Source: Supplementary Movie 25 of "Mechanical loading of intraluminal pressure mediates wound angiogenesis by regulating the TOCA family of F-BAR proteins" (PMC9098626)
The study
The authors sever blood vessels in living zebrafish, film the repair, and ask how mechanical forces from blood flow affect endothelial cells and their actin machinery.

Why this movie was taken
It follows the Arp2/3 complex, an actin nucleator, in an injured arterial intersegmental vessel (aISV) of an anaesthetised Tg(fli1a:EGFP-ARPC4);(fli1a:lifeact-mCherry) larva, about 3 days post fertilization. The middle of one aISV was cut by laser ablation. Green is EGFP-ARPC4 (Arp2/3 subunit) and red is Lifeact-mCherry (F-actin), both expressed in endothelial cells. Panels, left to right: green, red, merge. Frames are confocal z-projections; the matching figure is a lateral view, anterior to the left. Blood enters an aISV from the dorsal aorta, so the stump joined to the aorta is upstream and the other is downstream; dorsal is presumably up, making the lower stump upstream. Images were taken every 15 min; the printed clock runs from 0 to about 6 h. Time zero relative to injury and the scale bar length are not stated for the movie.

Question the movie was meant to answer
Where and when do Arp2/3 and F-actin signals appear in the two stumps of a severed vessel, and how does each stump behave over time?

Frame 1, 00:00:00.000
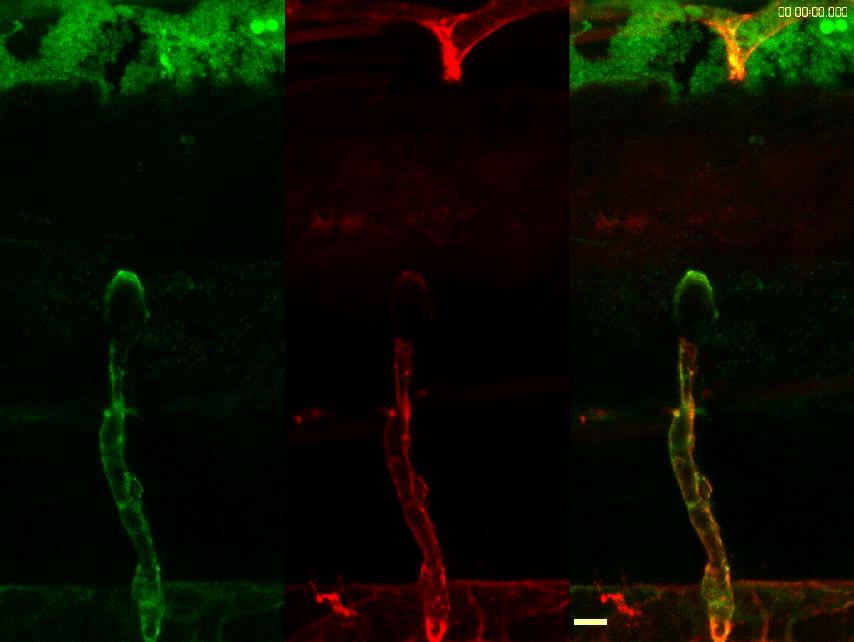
An aISV is a small endothelial tube that carries blood from the dorsal aorta up to the dorsal longitudinal anastomotic vessel. Its cells line the lumen, joined by junctions and supported by cortical actin. Arp2/3, reported by EGFP-ARPC4, nucleates the branched actin that typically drives protrusion at a migrating front; Lifeact reports F-actin in general. Cutting the vessel makes two stumps of one tube that face different loads: the upstream stump is still fed by the aorta and presumably bears blood pressure at a blind end, while the downstream stump should be largely spared. The experiment asks whether each can assemble Arp2/3 and actin and grow back.

The vessel is now severed, with a wide gap free of endothelium. The long upstream stump keeps ARPC4 and Lifeact along its walls and ends in a rounded cap, wider than the tube just below it, with ARPC4 strongest at the apex but little Lifeact. Pressure probably balloons this tip, though a still frame cannot prove it; the dim stretch beneath the cap may be thinned wall or uneven expression. The downstream stump is a short, blunt stub below the dorsal vessel, rich in F-actin, but diffuse, apparently non-vascular green-channel signal obscures its ARPC4. Neither stump shows a clear protrusion into the gap yet.

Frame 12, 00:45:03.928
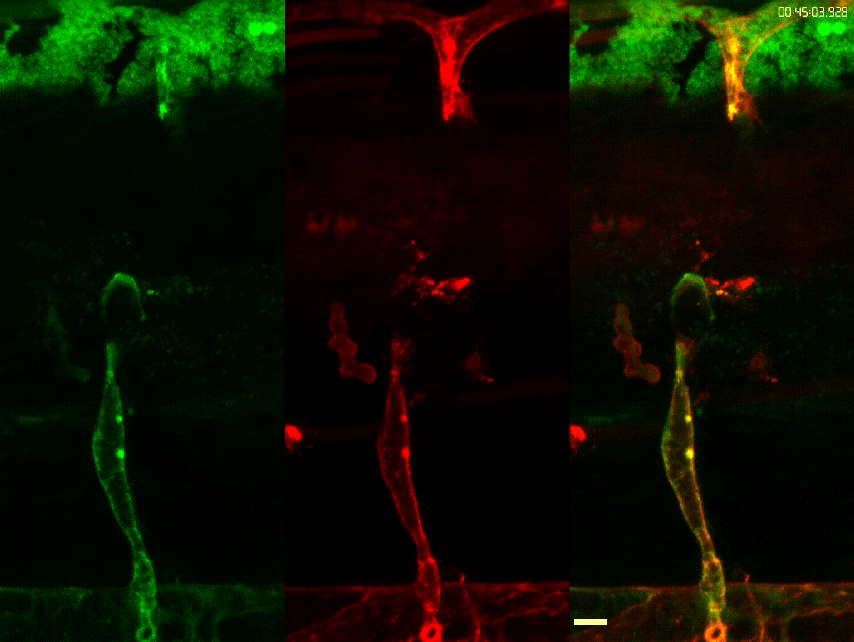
The downstream stump has started to regrow while the upstream stump changes calibre without advancing. The downstream endothelial cells extend steadily into the gap, roughly doubling the length of the free stub. ARPC4 now stands out along the stub and is brightest at its tip, where Lifeact is also strong. By 45 min a faint F-actin-rich skirt spreads beside the tip, probably a lamellipodium pushed by Arp2/3-nucleated branched actin.

By 15 min the upstream tube has lost its twist and swollen mid-length to about one scale-bar width, perhaps distended by blood, while the stretch just above its aortic base has pinched almost to a thread. By 45 min both changes have partly relaxed. The neck keeps ARPC4 but loses much of its Lifeact at 15 min and regains it by 30 min, so the two signals separate briefly. Bright ARPC4/Lifeact spots appear on one wall, possibly at junctions. The cap stays in place with ARPC4 at its apex; because it neither swells nor connects clearly to the neck, my ballooning reading weakens, and it could be a remnant of a damaged cell.

Lifeact-bright bodies that change shape and position gather around the cap, probably macrophages, since fli1a-driven reporters can label some myeloid cells, but their identity is untested here. Beside the base, a strand crossing the aorta puts out a small F-actin tip by 45 min.

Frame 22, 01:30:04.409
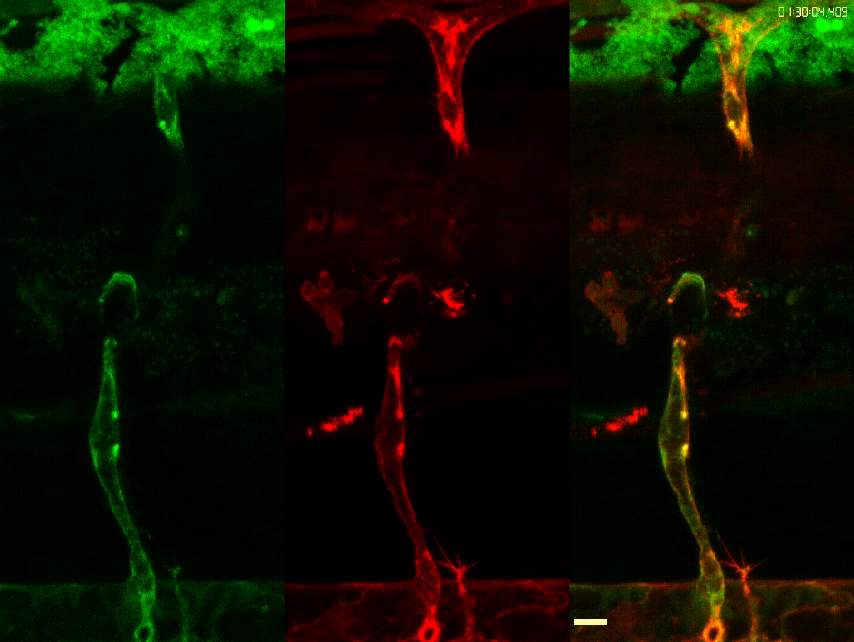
The downstream stump keeps regrowing, while the upstream stump reorganises its end without advancing. Downstream endothelial cells advance by about one scale-bar length, and ARPC4 and F-actin stay concentrated toward the front. The broad skirt gives way to short F-actin spikes, suggesting filopodia alongside Arp2/3-driven protrusion. From 1:00 a much dimmer, broad strand, visible mainly in the ARPC4 channel, runs ahead of this bright tip across most of the gap toward the cap. It is probably a thin leading process of an endothelial cell with little reporter, but another cell type is possible. The stub also widens around a dim, ARPC4-outlined space, which could be a lumen or a nucleus.

Upstream, the neck gains F-actin and ends in a small ARPC4- and Lifeact-positive tip, visibly apart from the cap. This tip may be the true, resealed end of the stump. The tube stays bulged below, with its wall spots in place, and the narrow stretch above the base shows paired walls again. A dim, shape-changing cell, probably a macrophage, moves over the cap by 1 h and leaves by 1.5 h with the cap still there, so it has not cleared it.

Near the upstream base, a neighbouring sprout extends F-actin-rich spikes, showing that endothelium near the aorta can still protrude.

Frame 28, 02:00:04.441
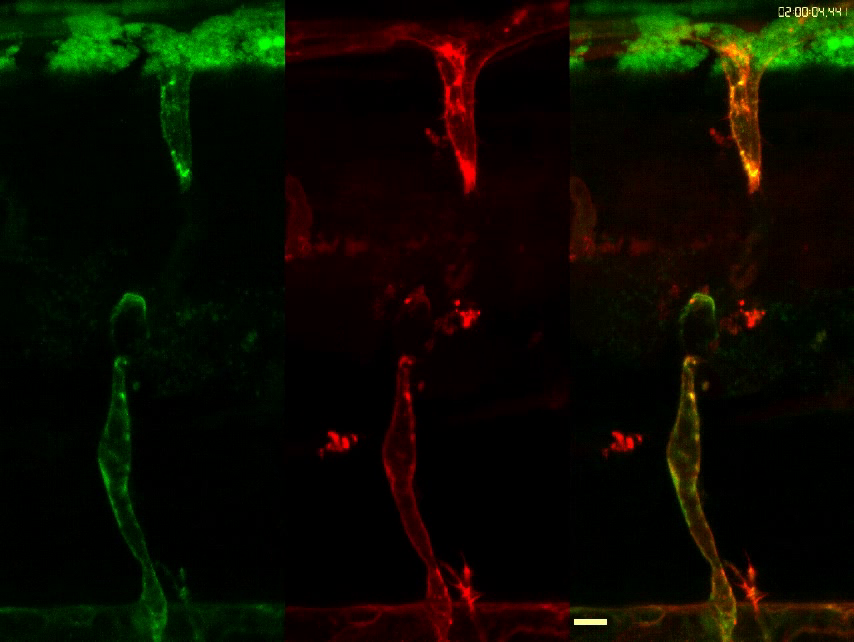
The downstream stump keeps regrowing and now tapers to a point, while the upstream stump still does not advance. The whole tissue has shifted ventrally, so the downstream tip's true gain is modest, roughly half a scale-bar length. Its endothelial cells first gather ARPC4 and F-actin in a blunt front at 1:45, then narrow into a Lifeact-rich tip with ARPC4 spots just behind it. The short spikes are gone, so branched and bundled actin are probably rebuilt repeatedly as the tip moves. The dim strand ahead of the tip persists and now comes close to the level of the cap, along the path the stump is taking. Behind the tip, two bright walls flank a longer dim core, which favours a lumen over a nucleus.

Upstream, the ARPC4/Lifeact wall spots and the neck's F-actin fade, perhaps as junctions remodel, though a focus change could contribute. The cap's outline now reaches closer to the neck, so a thin-walled balloon remains possible.

The neighbouring sprout near the aorta lays an F-actin-rich process against the upstream stump's base, where contact looks likely in projection, and the probable macrophage beside the cap has moved away.

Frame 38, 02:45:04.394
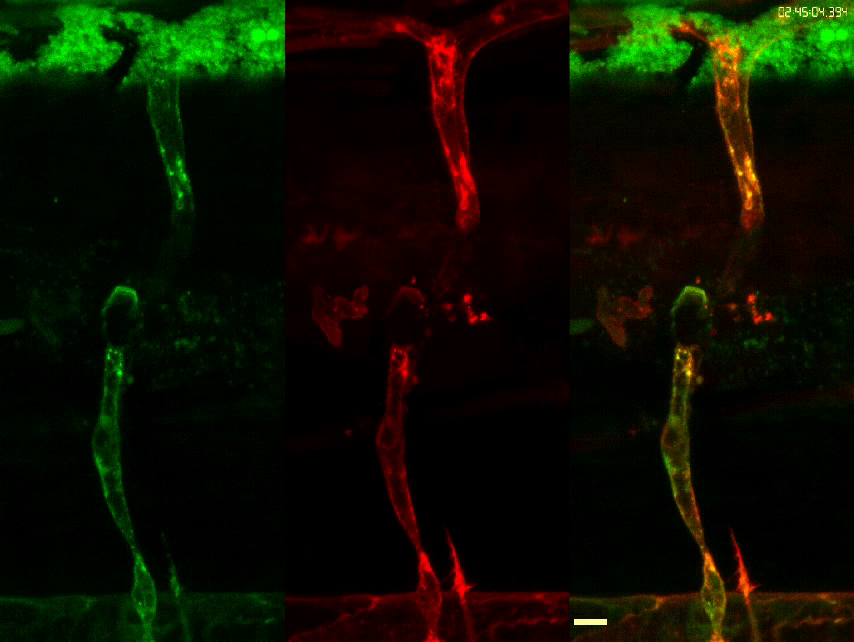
The downstream stump keeps regrowing, and the upstream stump rebuilds actin at its end without lengthening. Corrected for tissue drift, the downstream tip gains more than one scale-bar length, mostly in the last 15 minutes. Its pointed end opens by 2:30 into a rounded, thin front with dim Lifeact and little ARPC4, while ARPC4 and F-actin draw out into bright strands just behind it. The faint leading strand reaches the cap's flank by 2:15, with weak Lifeact along it, and by 2:45 runs straight on from the rounded front, which favours a thin endothelial process that the bulk of the stump follows. The bright strands behind could be junctions elongating as endothelial cells slide along each other, so not all ARPC4 here need mark the leading edge.

Upstream, the neck's end widens and gains ARPC4/Lifeact spots, then a small actin mesh, perhaps to reinforce the wall or its junctions. The stretch just above the aortic base begins to narrow again by 2:45. The dark-centred cap persists. A round Lifeact outline now appears in the mid-tube bulge, so a nucleus may contribute to the widening I attributed to blood.

A dim, probable macrophage contacts the cap at 2:15, then withdraws; a similar cell lies beside it at 2:45. The neighbouring sprout pulls back its process from the stump's base, and its spikes resolve into one long spike.

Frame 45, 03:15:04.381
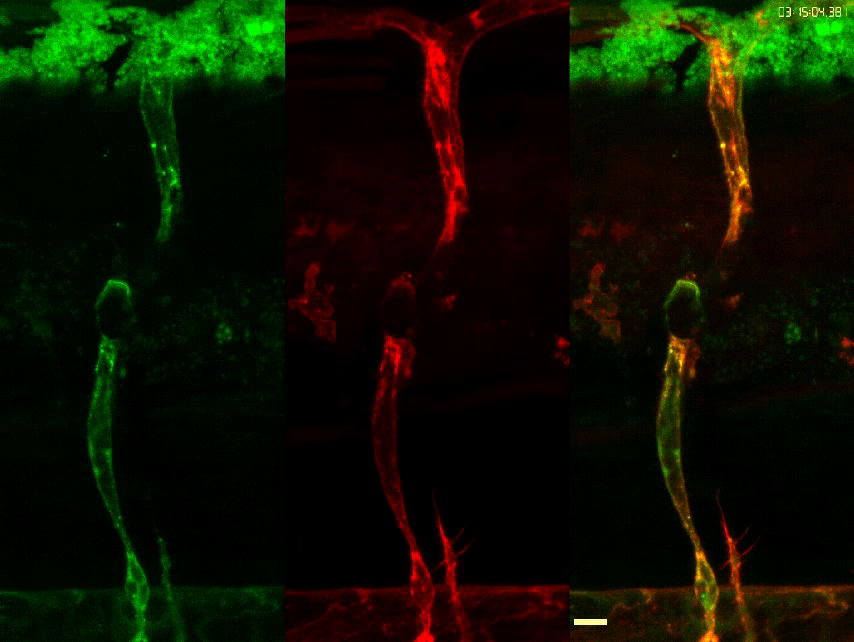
The downstream stump keeps regrowing and now turns toward the upstream cap, while the upstream stump again reworks actin without lengthening. Corrected for a small dorsal tissue shift, the downstream endothelium gains about half a scale-bar length or slightly more. Its dim, rounded front narrows into a curved, Lifeact-rich tip, and ARPC4 now reaches nearly to its end, consistent with branched actin being rebuilt at the front. The faint leading process ahead of it is now shorter and carries weak Lifeact toward the cap, probably still exploring the remaining gap, but no firm contact is visible.

Upstream, Lifeact strengthens at the neck, where the cap's ARPC4 outline now converges around a dark core. This favours a thin-walled balloon over a detached remnant, although pressure is untested. The stretch just above the aortic base has thinned to about a quarter of a scale-bar length, so the lumen there may be closing. The mid-tube Lifeact ring is gone, so the nucleus reading is uncertain.

A probable macrophage crosses the cap at 3:00 and has moved off by 3:15, leaving it intact. The neighbouring sprout lengthens, then adds side spikes with little ARPC4, resembling filopodia built mainly from bundled actin.

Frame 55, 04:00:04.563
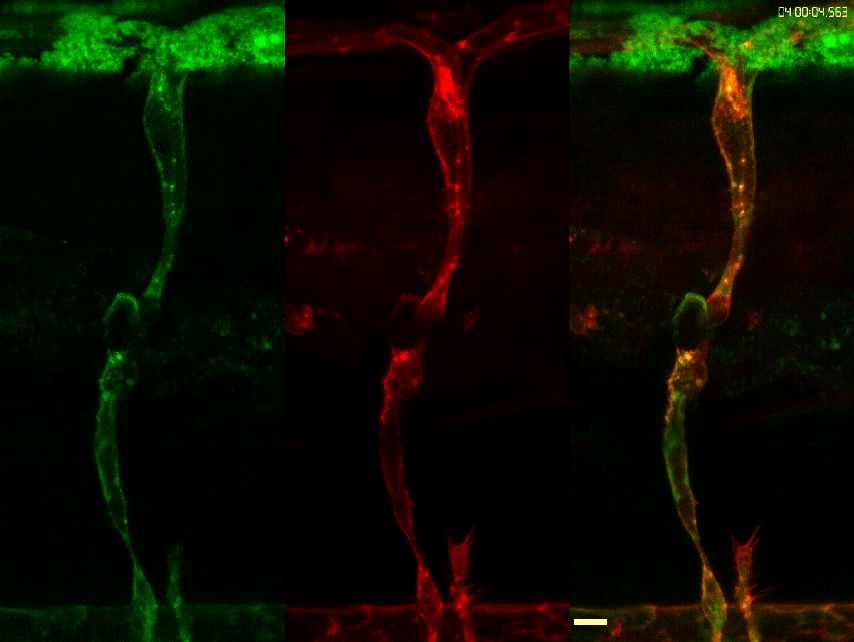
The downstream stump has nearly closed the gap by itself, and its endothelium now lies against the upstream cap, while the upstream stump still does not lengthen. Corrected for a ventral tissue shift, the downstream tip gains about two scale-bar lengths. It thickens behind a blunt end at 3:30, tapers to a Lifeact-rich point beside the cap's apex at 3:45, then spreads by 4:00 into a broad foot along the cap's flank, where the faint leading process had pointed. The foot is rich in F-actin but has little ARPC4, which lies mainly just behind it, so its actin may be mostly unbranched here. Contact is likely, but a projection cannot prove adhesion, and no shared lumen is visible.

Behind the foot, Lifeact drops along the stump while thin walls flank a wider dim core near the dorsal vessel, consistent with lumen expansion.

Upstream, the neck swells into an ARPC4/Lifeact mesh facing the foot, perhaps preparing junctions for fusion. Lower down, the stretch above the aortic base becomes a thread about one scale-bar length long, so the stump may now be partly shut off from the aorta. The cap persists. The neighbouring sprout's single long spike gives way to a broad, spiky front.

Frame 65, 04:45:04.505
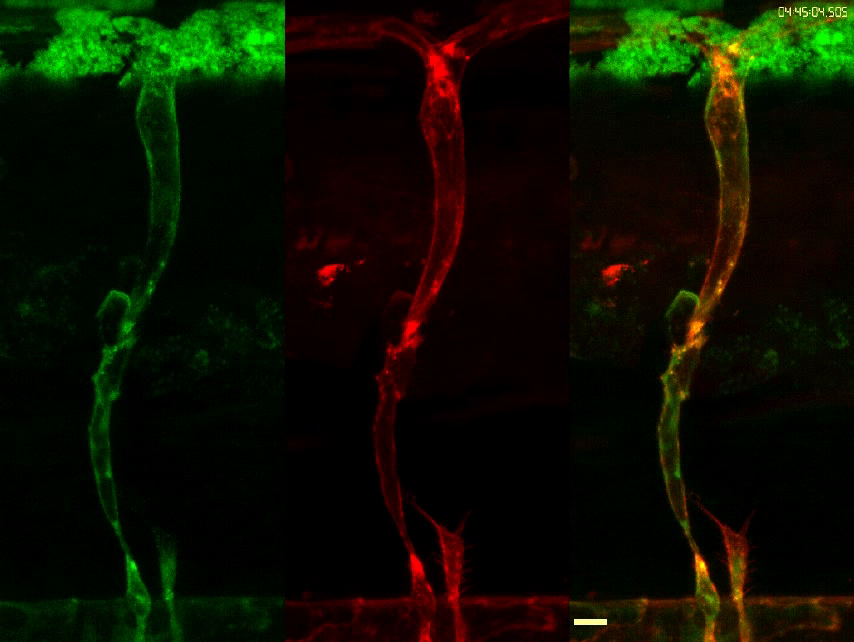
The downstream stump has now bridged the gap, and the two ends are probably building a shared junction. By 4:15 the downstream endothelium slides past the cap's flank to the upstream neck. Overlap grows by 4:30, and by 4:45 ARPC4 and Lifeact concentrate where the ends meet, while the upstream neck's rounded mesh becomes narrower and more elongated. New junctions often recruit branched actin in other systems, so Arp2/3 may now be strengthening adhesion rather than driving protrusion.

The downstream stump also widens along its middle, with paired walls now flanking a dim core almost to the contact. Its lumen is probably expanding toward the join, but continuity and blood flow cannot be seen.

The bypassed cap keeps its dark core and lies beside the connection. Its position again allows a remnant, although a side balloon is possible.

Near the aorta, ARPC4 and Lifeact brighten in the upstream stump's base from 4:30, as the neighbouring sprout sends a long F-actin process toward the stump just above.

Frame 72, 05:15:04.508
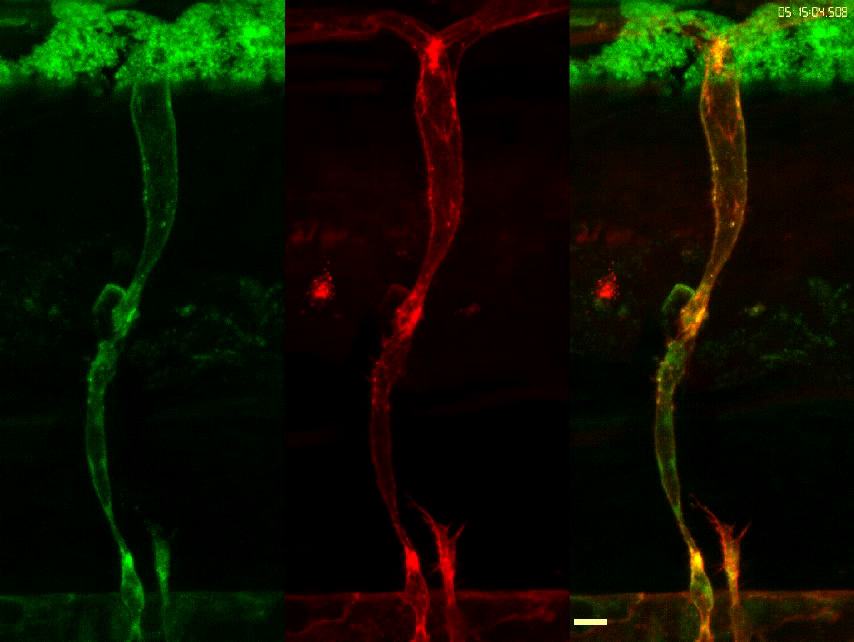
The bridged vessel is now remodelling its join rather than closing a gap. The compact F-actin patch where the ends meet opens by 5:00 into an outline around a dimmer centre, then becomes a longer mesh by 5:15, with ARPC4 overlapping it. Endothelial cells are probably enlarging a shared junction, with Arp2/3 renewing actin at contacts.

The downstream stump bows outward as its walls thin and gain paired ARPC4/Lifeact spots, while Lifeact strands, likely cell borders, cross its dorsal part. Its lumen is probably inflating, perhaps with blood from the dorsal vessel, but it still narrows at the join. The upstream neck slims further and carries wall spots and tiny side spikes, without clear overall gain of F-actin and without lengthening.

The upstream stump remains threadlike just above its base. If that stretch lacks a lumen, aortic pressure may not reach the tip, so I assumed steady pressure loading too readily.

The cap persists. The neighbouring sprout's long process shortens and re-extends, while a Lifeact-bright, probable macrophage turns granular.

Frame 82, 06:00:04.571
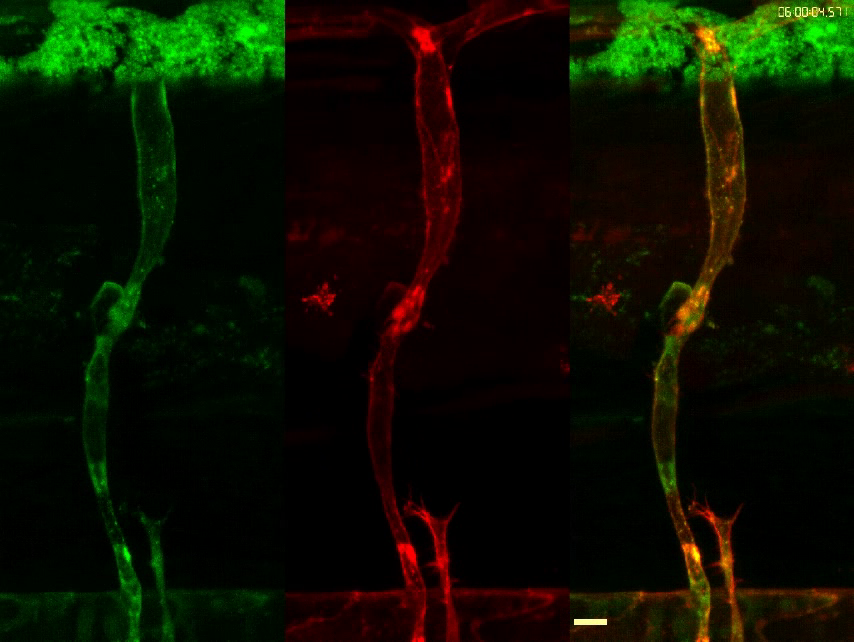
The upstream stump is now reopening from its aortic base, probably as blood pressure pushes a lumen through its narrow stretch. A small gap between paired walls shows just above the base by 5:30, it is longer by 5:45 with a pinch above it, and by 6:00 the walls run through into the wider tube, about half a scale-bar length apart. The tube becomes more even and its neck loses its mesh and most side spikes. Aortic pressure, which may have been kept from the tip while this stretch was threadlike, could now reach it again, well after the downstream stump closed the gap.

At the join, F-actin forms an outline around a dimmer centre at 5:30, lengthens by 5:45, then condenses again by 6:00 with ARPC4 still overlapping. Endothelial cells are probably still rearranging junctions; no open lumen or flow is visible across it. The downstream stump stays wide while its crossing Lifeact strands rearrange.

The neighbouring sprout forks, then sends branched F-actin processes close to the upstream stump, now with some ARPC4 near its tip. The cap persists.

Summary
Severing the aISV splits one endothelial tube into two stumps, and the downstream stump does almost all the repair. At 0:00 it is a short F-actin-rich stub. By 0:45 it extends, with ARPC4 and Lifeact at its tip, and it keeps growing as its front switches between skirt-like, spiky, pointed and rounded forms. From 1:00 to about 3:15 a much dimmer strand, seen mainly in the ARPC4 channel, runs ahead of the bright tip toward the cap, probably a thin leading endothelial process. Arp2/3-nucleated branched actin and bundled actin probably alternate in driving the growth. A dim core widens behind the front, probably a lumen. The endothelium reaches the upstream cap's flank at 4:00 and the neck by 4:15–4:45, where ARPC4 and F-actin concentrate, probably in a new junction.

The upstream stump never clearly elongates. Its mid-length swells by 0:15, and it rebuilds actin at its neck from about 1:30 while a dark-centred cap persists. Just above its aortic base it pinches early, partly relaxes, becomes threadlike, then regains paired walls by 5:30–6:00. By 6:00 the stumps are bridged and the join is still remodelling, but neither a continuous lumen nor blood flow is shown.

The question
The movie answers this partly. The location and behaviour are clear: ARPC4 and Lifeact enrich toward the advancing downstream tip (0:45, 1:30, 3:15), then at the join (4:45–6:00). The signals do not always coincide: the foot at 4:00 is F-actin-rich but ARPC4-poor, and the upstream neck at 0:15 keeps ARPC4 while Lifeact is low. Upstream, both signals otherwise mark walls, spots and the neck without elongation, while the cap carries ARPC4 with little Lifeact. Thus ARPC4 recruitment alone does not predict migration.

Diffuse green-channel signal hides early downstream ARPC4. One vessel, without measured pressure or Arp2/3 inhibition, cannot show why the stumps differ or that Arp2/3 drives the growth.

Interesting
First, the upstream stump has a visible width above its base at 0:00, pinches at 0:15–0:30, shows paired walls again by about 1:15–2:30, becomes threadlike from about 2:45, most extensively at 4:00–5:15, and reopens from 5:30. Its lumen may have collapsed and reinflated more than once, so pressure at its tip may have varied. In another larva of this study, an injected tracer fills an upstream stump to its blind end, so such stumps can stay open to the aorta. The shape change is clear here; the cause is not. Labelled plasma or red cells, with fast imaging, would test this.

Second, the cap keeps ARPC4 but little F-actin for six hours, despite visits by probable macrophages. It could be a dead-cell remnant or a side balloon; I cannot decide. Membrane, nuclear and death markers, plus a lumen dye, would separate these.

Third, a neighbouring sprout near the aorta first shows an F-actin tip at 0:45, touches the upstream stump's base in projection around 1:45–2:15, and sends branched processes close to the stump by 6:00. Wound signals may attract it, or it may be unrelated growth. In other work, cutting one intersegmental vessel quickly activates Erk in the vessels next to it (PMC8175085), so a response by uncut endothelium is plausible. I am confident it protrudes, but not why. Comparing uninjured segments and blocking VEGF signalling would help, as would imaging longer to see whether it connects.

